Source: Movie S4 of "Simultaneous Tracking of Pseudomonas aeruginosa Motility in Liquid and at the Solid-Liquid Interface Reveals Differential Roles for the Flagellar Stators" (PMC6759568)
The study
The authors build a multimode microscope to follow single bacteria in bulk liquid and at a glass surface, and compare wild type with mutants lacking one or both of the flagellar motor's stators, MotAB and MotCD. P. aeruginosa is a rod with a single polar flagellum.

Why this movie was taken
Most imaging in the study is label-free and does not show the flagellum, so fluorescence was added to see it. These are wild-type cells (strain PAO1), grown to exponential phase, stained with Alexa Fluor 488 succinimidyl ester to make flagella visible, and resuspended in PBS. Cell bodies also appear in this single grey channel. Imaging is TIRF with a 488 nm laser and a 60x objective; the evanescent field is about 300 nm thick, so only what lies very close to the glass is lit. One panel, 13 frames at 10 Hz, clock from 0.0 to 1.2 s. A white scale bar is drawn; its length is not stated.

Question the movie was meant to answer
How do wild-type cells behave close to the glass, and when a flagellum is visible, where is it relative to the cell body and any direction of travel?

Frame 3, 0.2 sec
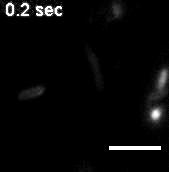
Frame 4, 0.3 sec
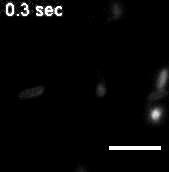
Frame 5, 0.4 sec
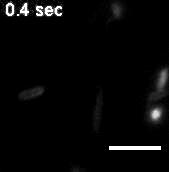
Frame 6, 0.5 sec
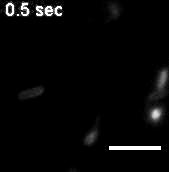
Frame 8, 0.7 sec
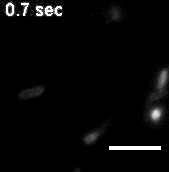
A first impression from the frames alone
Swimmers curve in opposite senses, a possible readout of pushing versus pulling. Seen: the first swimmer's heading turns clockwise in this view from 0.1 to 0.5 s, and at 0.5 s its filament is behind it. The second swimmer's inbound signal (0.9-1.0 s) steepens slightly, also clockwise if it is travelling inward. Its 1.1 s arc, if outward, bends anticlockwise and more tightly. A residual patch at the edge at 1.2 s supports outward travel. Established: near a solid wall, counter-rotation of body and filament makes swimmers circle, and reversing the motor reverses the sense; in some other single-polar-flagellum bacteria backward swimming near a wall curves more strongly than forward swimming. Inference: the curvature sign may reveal the motor state where the filament cannot be seen, with the second cell switching from push to pull beside the top cell. The notes mention curving but do not compare the senses. There are only two cells, the inbound curvature is weak, and cell identity is not certain.

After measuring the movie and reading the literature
Two swimmers bend oppositely; tail role untested
Two bacteria swimming at the glass bend in opposite directions, but only the first one's tail can be seen and other movies of the study show cells bending both ways without reversing, so the bend does not tell us here whether a tail pushes or pulls.

The tests that matter failed or could not be run: no sense change within one cell was measured (0 of 2), the second cell's filament is not resolved, and turning sense does not follow reversals in the two usable companion movies (0 of 2).

A polar flagellum that pushes a rod along glass should make it circle one way; pulling, the other. The reader proposed that two swimmers show this.

The pixels support part of it. The first swimmer's three streaks lie on one clockwise circle of about 10 um radius (bar 6 um), and its filament trails at 0.5 s. The second cell's arc at 1.1 s bends the other way if outbound, radius about 4 um, at five of five thresholds. Edge signals before and after favour one cell entering, pausing and leaving. But its inbound streak is straight, its halves differing by 1.2 degrees.

Its motor state is unknown. A profile that finds the first cell's filament finds none on the dimmer second. Push then pull, pull then push, or deflection by the neighbour all fit.

I tested one hint in favour. The first swimmer leaves at 1.1 s with filament leading, by the authors' arrows, on a faint trace that bends anticlockwise. But the same cell, parked, gives a similar or larger value in six of six frames, so the bend is the angle between body and filament. The hint is withdrawn.

The companion movies caution against reading state from sense. In S3, a leg before two reversals curves weakly clockwise (+0.0014/px) and the leg after, the same state by parity, anticlockwise (-0.010/px); the reversed leg is nearly straight and slower, so state may still affect the path. In S1 one cell swings 142 degrees one way and 127 the other without reversing. Height and flagella are unseen, so this is no refutation.

Fig. S2C prints this sequence and marks only the first cell; its caption calls all others stationary, overlooking the second swimmer. The paper compares push and pull speeds; I found no comparison of turning sense. Two of its figures appear mirrored against their movies, so absolute handedness is unusable.

The principle is in print: H. pylori pushers and pullers were told apart by near-wall turning sense in 116 cells, with a mutant control, and P. aeruginosa near glass has been scored for both senses. Only a filament-verified test in this species would be new, and two cells at 10 Hz cannot give it.

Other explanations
1. The bend is a contact deflection, pivot or post-reversal turn at the top cell, not steady wall curving (about 30%). For: starts within a few px of the paused object there; R 4 um is much tighter than the first swimmer or S3 (about 10 um). Against: both halves of the arc curve equally.
2. Two different cells, or the arc inbound (about 10%). For: 10 Hz, one exposure per streak. Against: patch at the arc's edge at 1.2 s and nothing new beside the top cell.
3. Sense varies within one motor state through height, tilt or rambling (compatible with the others, likely contributes). For: S1 swings +48, -142, +127, -126 deg with smoothed speed never near zero and largest 6-frame direction change 74 deg; S3 +0.0014/px before and -0.010/px after two reversals, same state by parity. Against: flagella and height unseen; and S3's reversed leg differs in speed and is straighter (about 1.3 against 1.7 px/frame), so state may still matter.
4. Compression or display artefact (under 5%): the arc is stable over thresholds and printed in Fig. S2C.

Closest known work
Nearest: PMC7834020 (opened), Helicobacter pylori. Same: near-wall turning sense used to infer motor state where flagella are unseen, CW for pushers and CCW for pullers viewed from the fluid, 116 cells, with a cheY mutant giving CW only. Differs: species, no labelled filament.
PMC5155295 (opened), P. aeruginosa near glass and host cells: scores CW, CCW, linear and pause sections, and extrapolates a 'CW run-CCW reverse-turn' pattern. Same species and surface; no flagellum seen.
PMC6759568 (source, opened): push and pull, circular tracks, no sense comparison found.
PMC4438609 (opening only): curvature sense depends on the surface. PMC9765564, PMC5711944 (openings only): labelled P. putida push, pull and wrap.
Left as new: only a filament-verified sense test in P. aeruginosa, which this movie does not supply. The Vibrio wall-asymmetry paper was not found in my searches; it is cited in the opened papers.

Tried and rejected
Inbound CW turning: rejected, straight. First cell's CCW exit as support: rejected by the parked-cell control (6 of 6 frames as strong or nearly so). Second cell's filament from its 1.0 s profile: unresolved, though the same profile finds the first cell's filament at 0.5 s (width 1.3-1.8 px against 2.4-2.9 for the body); that cell is brighter, so a faint filament could be missed. First cell as the arc: rejected, both present at 1.0 s. Absolute handedness: unusable, view and mirroring unknown. S2, S5: not informative.

